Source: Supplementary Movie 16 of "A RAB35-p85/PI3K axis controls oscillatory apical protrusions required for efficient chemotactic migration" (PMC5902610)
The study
The authors ask which RAB GTPases, small proteins that regulate membrane traffic, affect circular dorsal ruffles (CDRs), ring-shaped, actin-rich protrusions on the upper surface of cells, and whether these structures matter for directed cell migration. Most of the work uses cultured mouse embryonic fibroblasts (MEFs).

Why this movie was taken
It tests two RAB35 mutants found in human tumours, A151T and F161L, without growth factor stimulation. Phase contrast, no fluorescent marker. Four panels: top row A151T, bottom row F161L; left column without doxycycline (-DOX), right column with doxycycline (+DOX), the drug used to switch on the introduced RAB35 gene. The cells are taken to be MEFs, as in the paper's other doxycycline experiments; the text available does not state this for this movie. The printed clock runs from 00:00 to 00:59, read as hours:minutes; 120 frames fit the paper's usual 30 s interval over 1 h. A scale bar is drawn, but its length is not given.

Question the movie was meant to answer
Does expressing either RAB35 mutant change dorsal ruffling at the cell surface, compared with uninduced cells?

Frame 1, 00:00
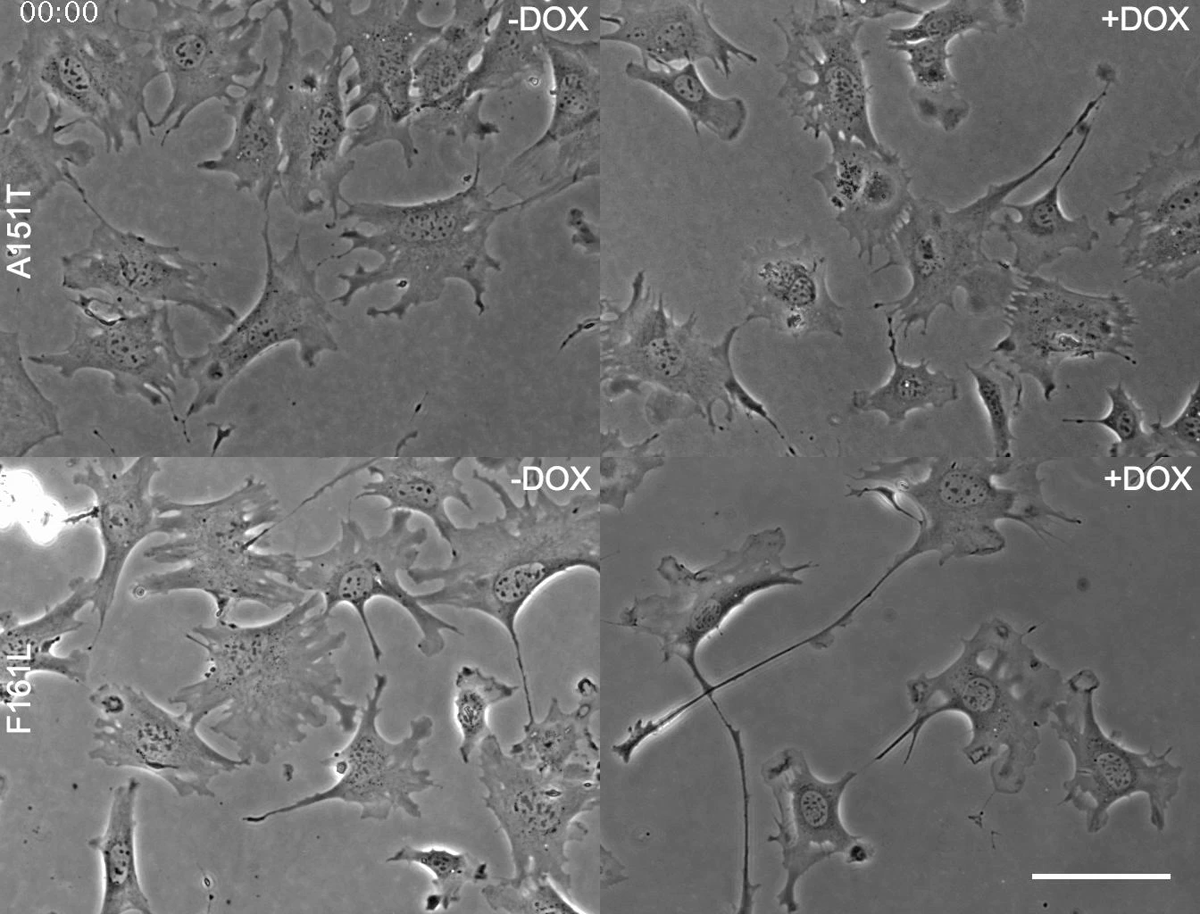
These are adherent fibroblasts, taken to be MEFs, which pull themselves along by pushing out thin actin-driven lamellae and retracting a tail. When actin polymerises under the upper membrane instead of at the edge, it raises dorsal folds; if these close into a ring, they form a circular dorsal ruffle (CDR), which typically contracts inward within minutes. In other work, CDRs follow growth factors such as PDGF, acting through PI3K and Rac. RAB35 controls endosomal recycling and actin regulators, and these two tumour mutants have been linked to growth-factor-independent PI3K signalling. The test is whether expressing either one is enough to drive ruffling without a stimulus.

At the start, cells in all four panels are attached and spread, with phase-dark nucleoli, lobed or spiky margins and, in some, long thin tails that suggest incomplete retraction. Induced F161L cells already carry dark, curled folds and small loops near their margins, probably ruffles, but a few uninduced F161L cells have similar small rings, so the fold is not unique to induction. In induced A151T, a cell packed with dark granules has a rounded, shaded dome beside them, possibly a dorsal ruffle, while uninduced A151T cells show only small dark spots. Thickness makes the contrast here, so a single frame cannot separate moving ruffles from static folds or vacuoles; density also differs between panels.

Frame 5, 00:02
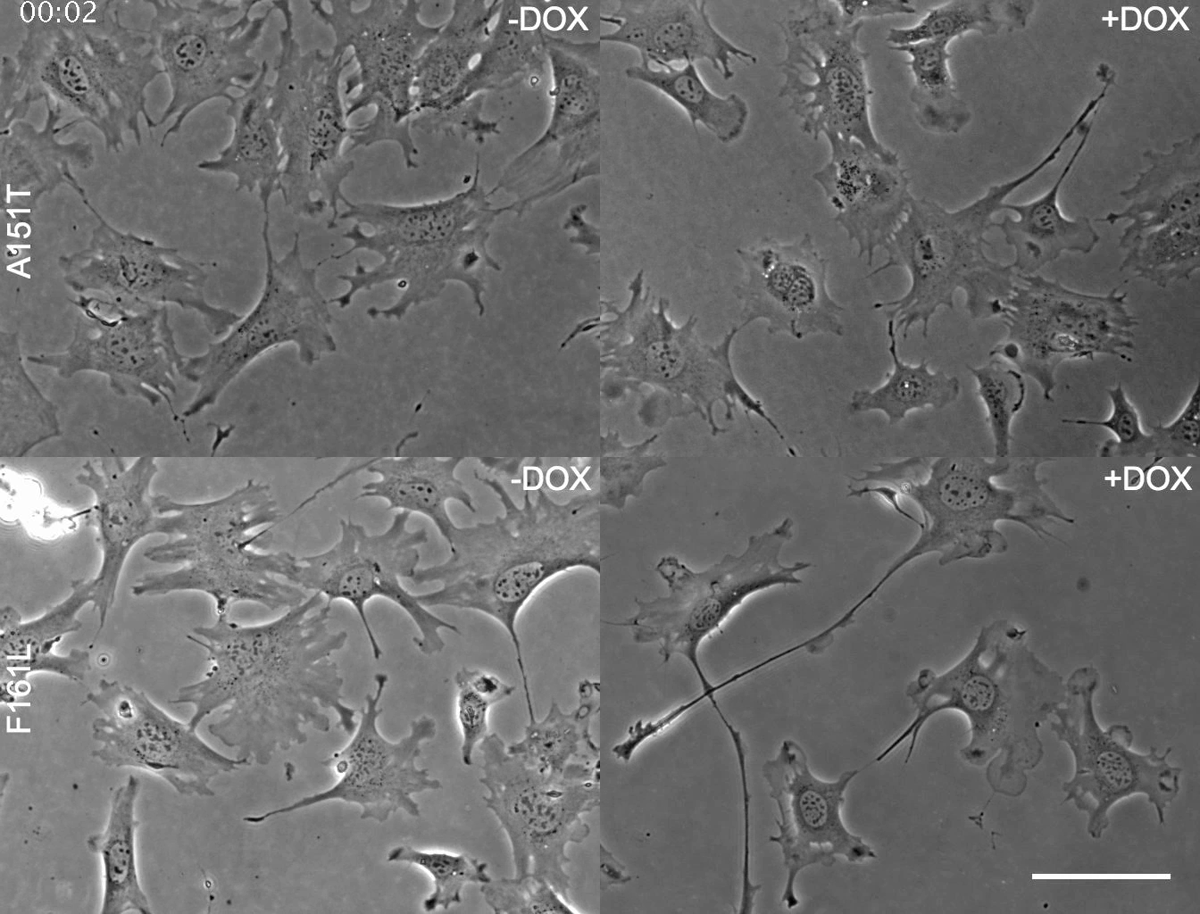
Many of the folds are live ruffles, because they form, close up and flatten within two minutes, faster than the cells themselves move. In induced F161L cells, the long fold along one cell's broad margin draws together into a small, tight loop, while a neighbour's folded edge opens into a flat, thin lamella and the round dark knob on the lowest cell shrinks to a small dark tip. This probably reflects rapid actin assembly and disassembly beneath the membrane.

Uninduced F161L cells also ruffle: one small dark ring shrinks to a compact spot, leaving a phase-bright one, possibly a macropinosome sealed as the ruffle closed, and another cell raises a new dark fold. In A151T, a dark spot appears on an uninduced cell's lamella, while an induced spindle-shaped cell curls up a fold along its side. Ruffling therefore has a baseline without doxycycline, so any mutant effect must show in frequency or size, which this interval is too short to judge.

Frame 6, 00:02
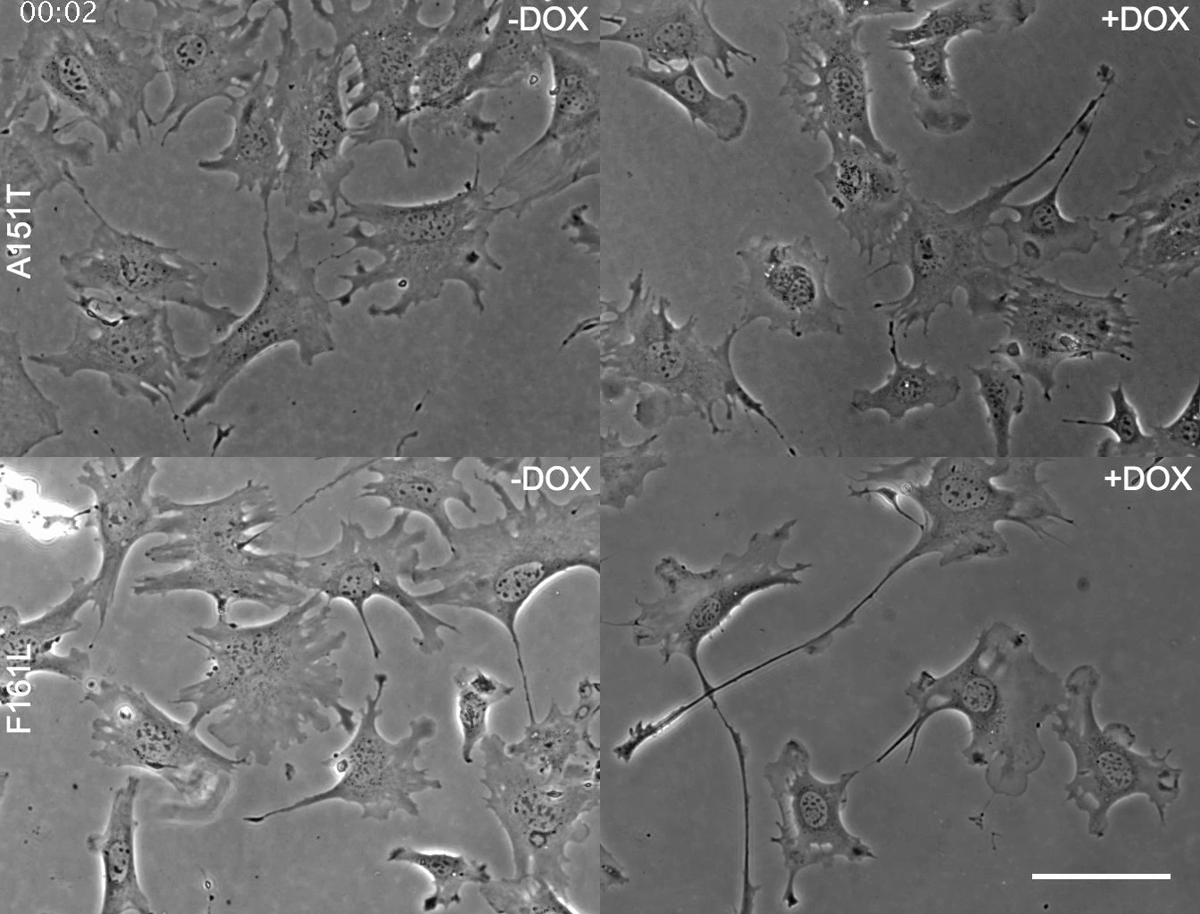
Ruffles are being taken down as quickly as they are raised, on a scale of about half a minute, which fits transient actin assembly under the upper membrane. In the induced F161L panel, the tight loop at one cell's margin has flattened, leaving smooth lamella. Its actin has probably been disassembled, and whether it sealed off a macropinosome cannot be told, since no clear phase-bright vesicle is left behind.

In induced A151T, a small cell's irregular dark patch rounds into a compact oval with a dark rim and paler centre. This resembles a small CDR closing up, although a single step cannot exclude a folded flap. The spindle-shaped neighbour's long side fold shortens and breaks into pieces, so that ruffle is collapsing without forming a ring.

Uninduced cells do the same: beside the nucleus of one F161L cell a new dark-rimmed ring rises within half a minute, a small dorsal ruffle that needs no induction, while the compact spot on another turns phase-bright. The blurred arc beside an uninduced F161L cell is probably out-of-focus floating material, not a new lamella. Too few events have occurred to compare frequencies.

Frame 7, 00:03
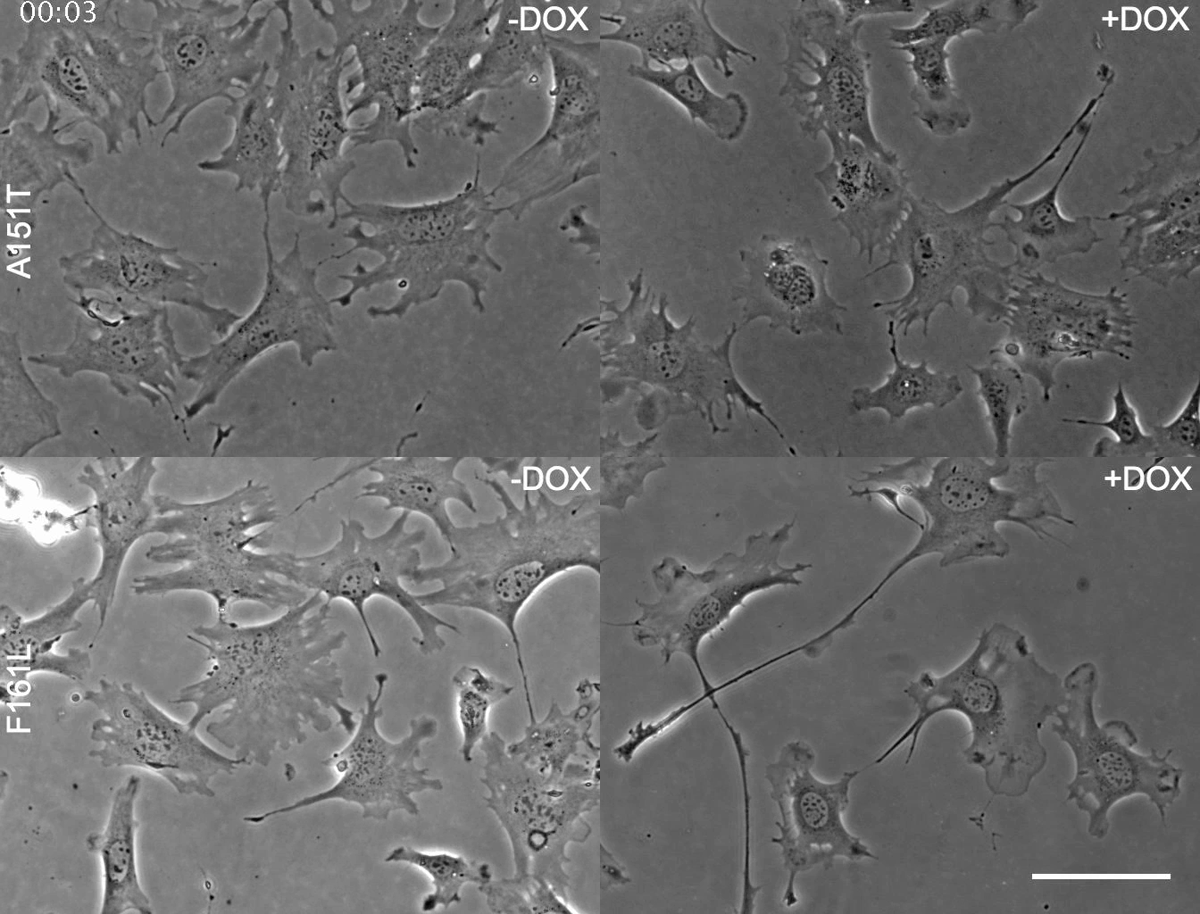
Small rings are contracting rather than spreading in induced A151T cells, as expected when a dorsal ruffle closes over its own cup. The oval on the small cell, seen rounding up last time, has shrunk to a dark, irregular knot and lost most of its pale centre, which strengthens the reading of a closing small CDR, though a collapsing flap would look similar. At a larger neighbour's edge, a dark patch has rounded into a rim with a pale centre, possibly a cup or a newly sealed macropinosome. The spindle-shaped cell's side fold is now only faint fragments, and another cell's rounded lamella has a darker, scalloped edge, probably a peripheral ruffle.

Uninduced cells remain active: the A151T lamellar spot has vanished, and an F161L cell shows a small, dark-rimmed ring. The blurred arc is gone, supporting floating material. Induced F161L cells mostly keep their broad lamellae, with no large CDR. Neither mutant yet stands out from this baseline.

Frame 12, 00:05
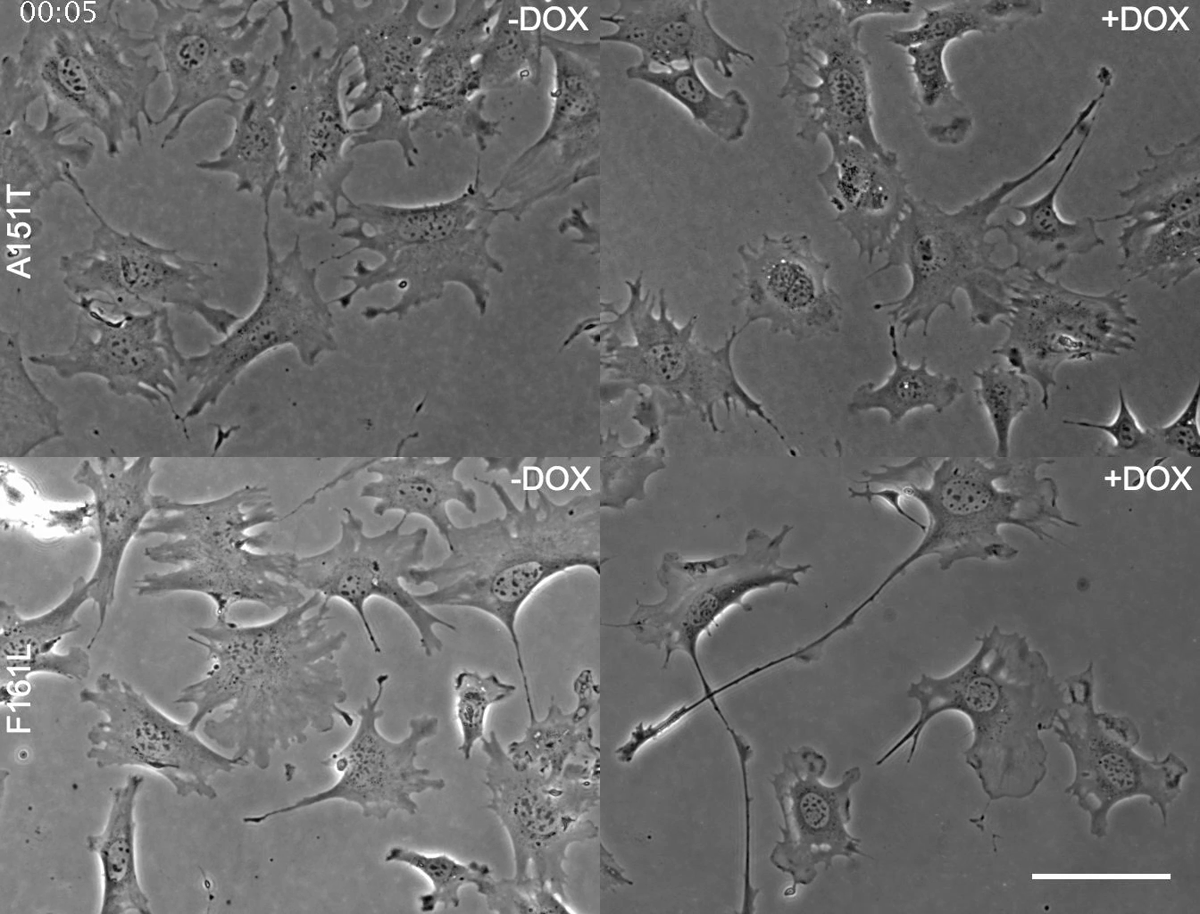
The small dorsal ruffle on the induced A151T cell has run to completion: its dark knot comes to lie against the nucleus and dissolves within about a minute, leaving tiny phase-bright dots there. Those are probably macropinosomes, which favours a closing cup over a collapsing flap, although a few bright dots were already present. The granule-filled neighbour gathers a dark fold beside which a distinct bright dot appears by 00:05. The pale-centred rim on the larger neighbour's edge persists, then turns abruptly into a dark knot, so it was more likely an open cup or bleb than a sealed vesicle.

Uninduced cells complete the same cycle. The F161L ring widens until about 00:03, then contracts to a narrow slit and a small bright spot by 00:05, and an A151T cell raises a ring that shrinks to a dark knob over about two minutes. Ring closure is therefore part of the baseline.

Induced F161L cells become more active: one cell develops a long fold along its upper margin, and others raise dark folds at their edges, consistent with renewed local actin assembly. This hints at more activity with induction, but differences in cell density and few events leave it unproven.

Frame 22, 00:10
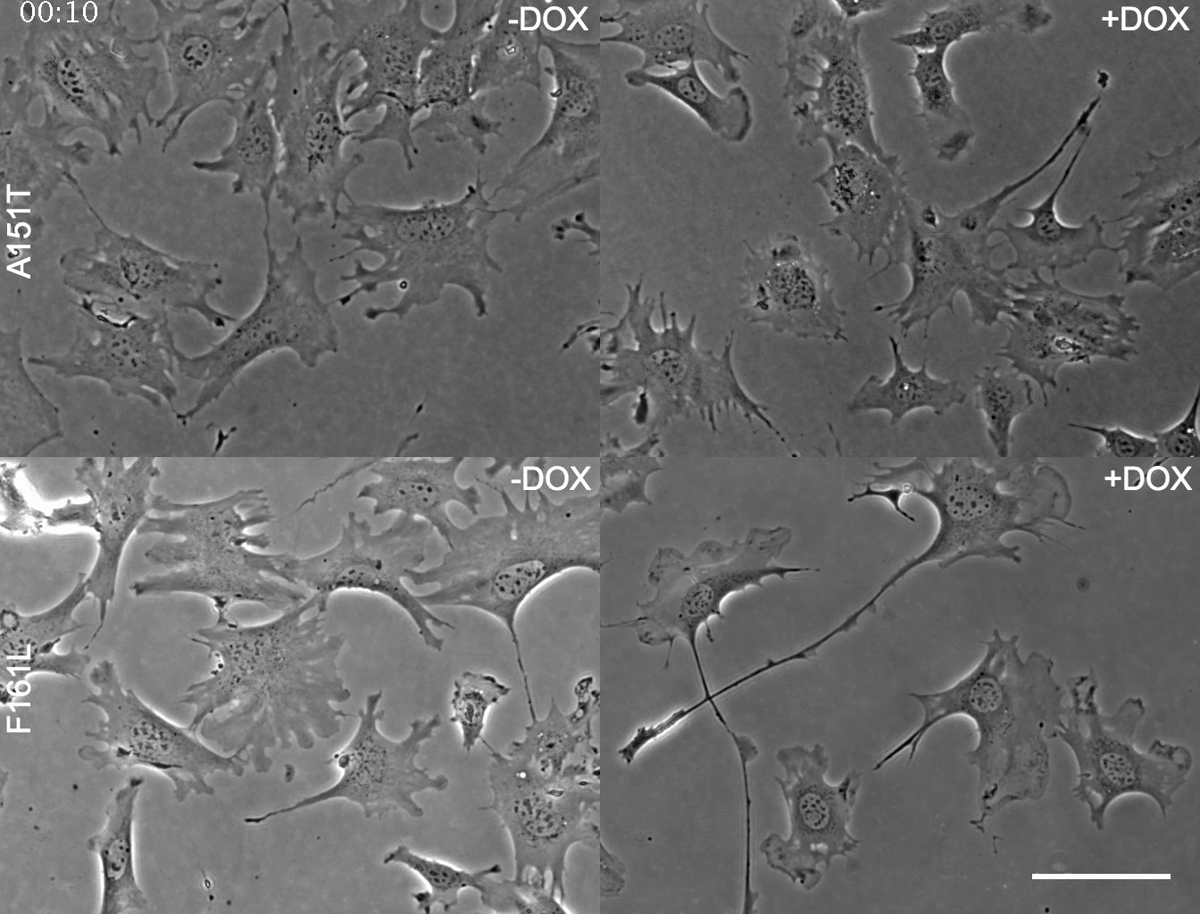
The cells are now remodelling their outlines as well as ruffling, and the largest shape change occurs without induction. An uninduced F161L cell keeps a thin tail until 00:07, then loses it within half a minute, leaving a smooth concave edge that runs to a broader process still anchored beside it. Slow loading followed by sudden shortening suggests that adhesions gave way under actomyosin tension, with the remaining edge pulled into an arc between anchored ends. In uninduced A151T, one cell's lower lamella thins into narrow processes with dark tips, probably gradual retraction around persistent adhesions, and another raises a dark patch beside its nucleus that condenses and dissolves by about 00:08.

In induced F161L, the long upper fold flattens into a broad, scalloped lamella, so this ruffle was remodelled without closing into a ring. A neighbour's rounded lamella narrows and becomes ragged while another cell extends a fresh one. In induced A151T, the granule-filled cell's fold contracts to a small dark spot beside a persistent bright dot, probably a macropinosome, and other cells raise dark patches that shift around their margins. Induced cells appear more ruffly, but density remains a confounder.

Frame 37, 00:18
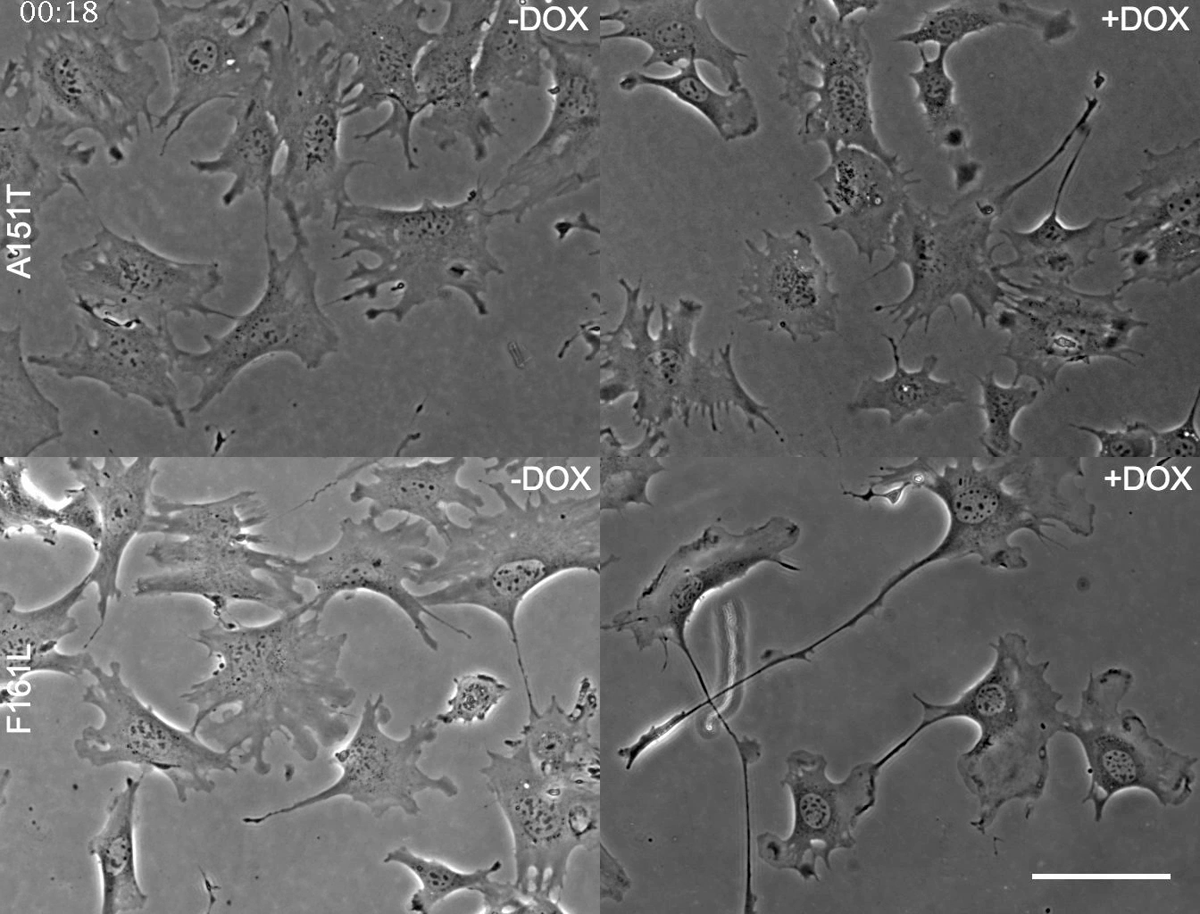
In induced A151T, a dorsal ruffle now runs from dome to vesicle, the clearest case so far. On the granule-filled cell, a shaded dome appears at 00:13, widens to about a nuclear width by 00:15, contracts within a minute and leaves a phase-bright vesicle by 00:17–00:18. In other work, closure of such a circular cup forms a macropinosome (PMC4179697), and this order fits a small CDR closing over fluid, although no tracer shows that it sealed.

Uninduced cells do the same. An A151T cell's dark patch condenses beside its nucleus from 00:13 and leaves a bright vesicle by 00:18, and an F161L cell closes a ring near 00:15 into a brief bright body, then opens a wider one. Ring formation alone therefore does not distinguish induction.

In induced F161L, a loop where one cell's short arm meets a neighbour's thin tail widens from 00:12, crumples by 00:15 and gives way to lamella reaching along the tail, so its actin is probably reused for protrusion. The largest lamella raises a string of dark folds around 00:14 that later fade. An uninduced F161L cell draws in its pointed extension and rounds up, probably losing adhesion.

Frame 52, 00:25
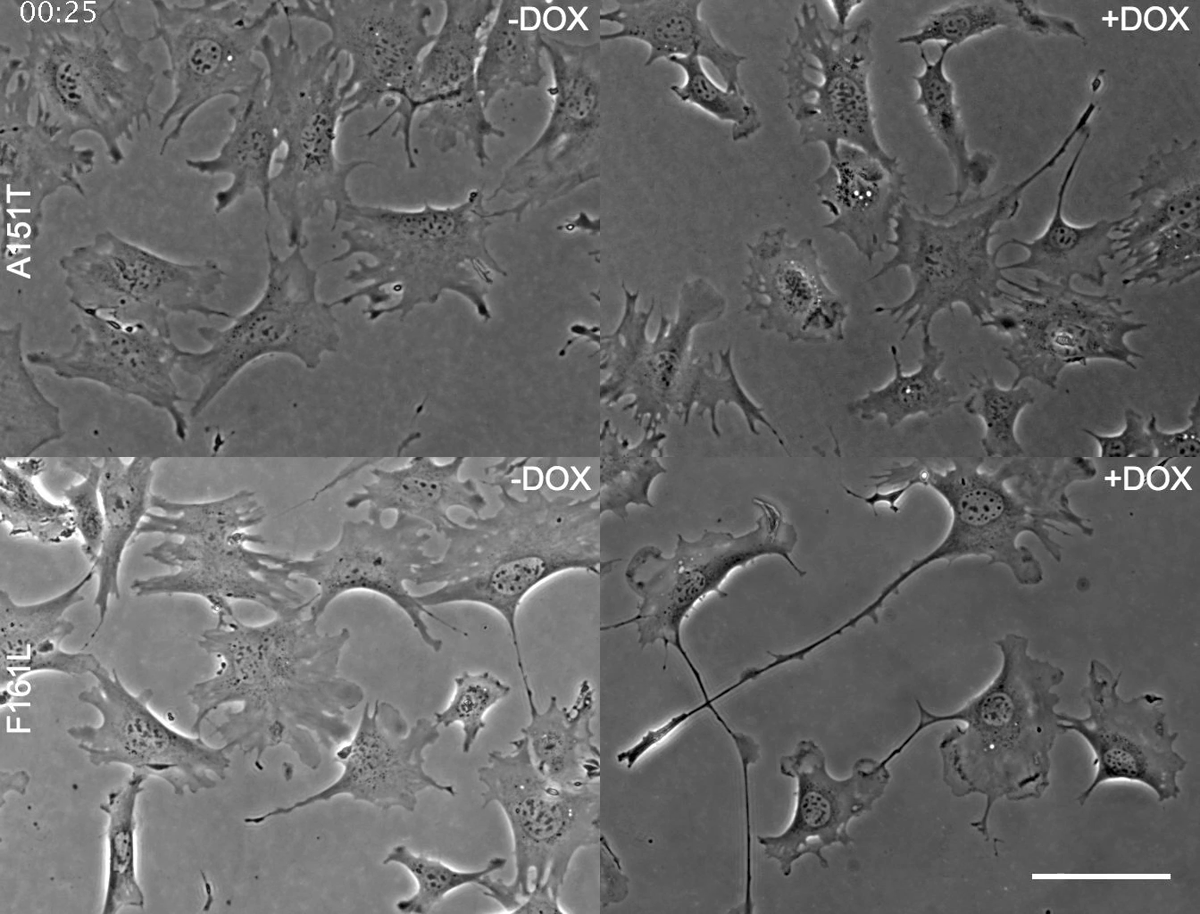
In induced F161L, a closing ruffle is now followed directly by vesicles. The upper-left cell's long marginal fold pulls into a dark loop by 00:22, shrinks beside the nucleus within about a minute, and by 00:25 a cluster of phase-bright dots lies there, as expected if the cup sealed into macropinosomes. The largest lamella instead alternates: dark folds at 00:19 flatten and broaden by 00:22, then a rim of folds returns around its lower margin by 00:24. A bright dot near its nucleus appears as the first folds collapse and persists. Repeated local bursts of actin assembly would explain both. The curved lines at the upper-left cell's tip at 00:25 match drifting material.

In induced A151T, a spread cell's dark patch turns into a phase-bright ring at 00:19, the tailed cell contracts a dorsal fold against its nucleus, and the granule-filled cell gains more bright vesicles. A cell near the upper edge loses a long process within half a minute at 00:21, probably as adhesions fail.

Uninduced cells also take part: an F161L ring contracts to a bright body by 00:20 and breaks into small dots, A151T processes become webbed with lamella, and the rounded F161L cell respreads.

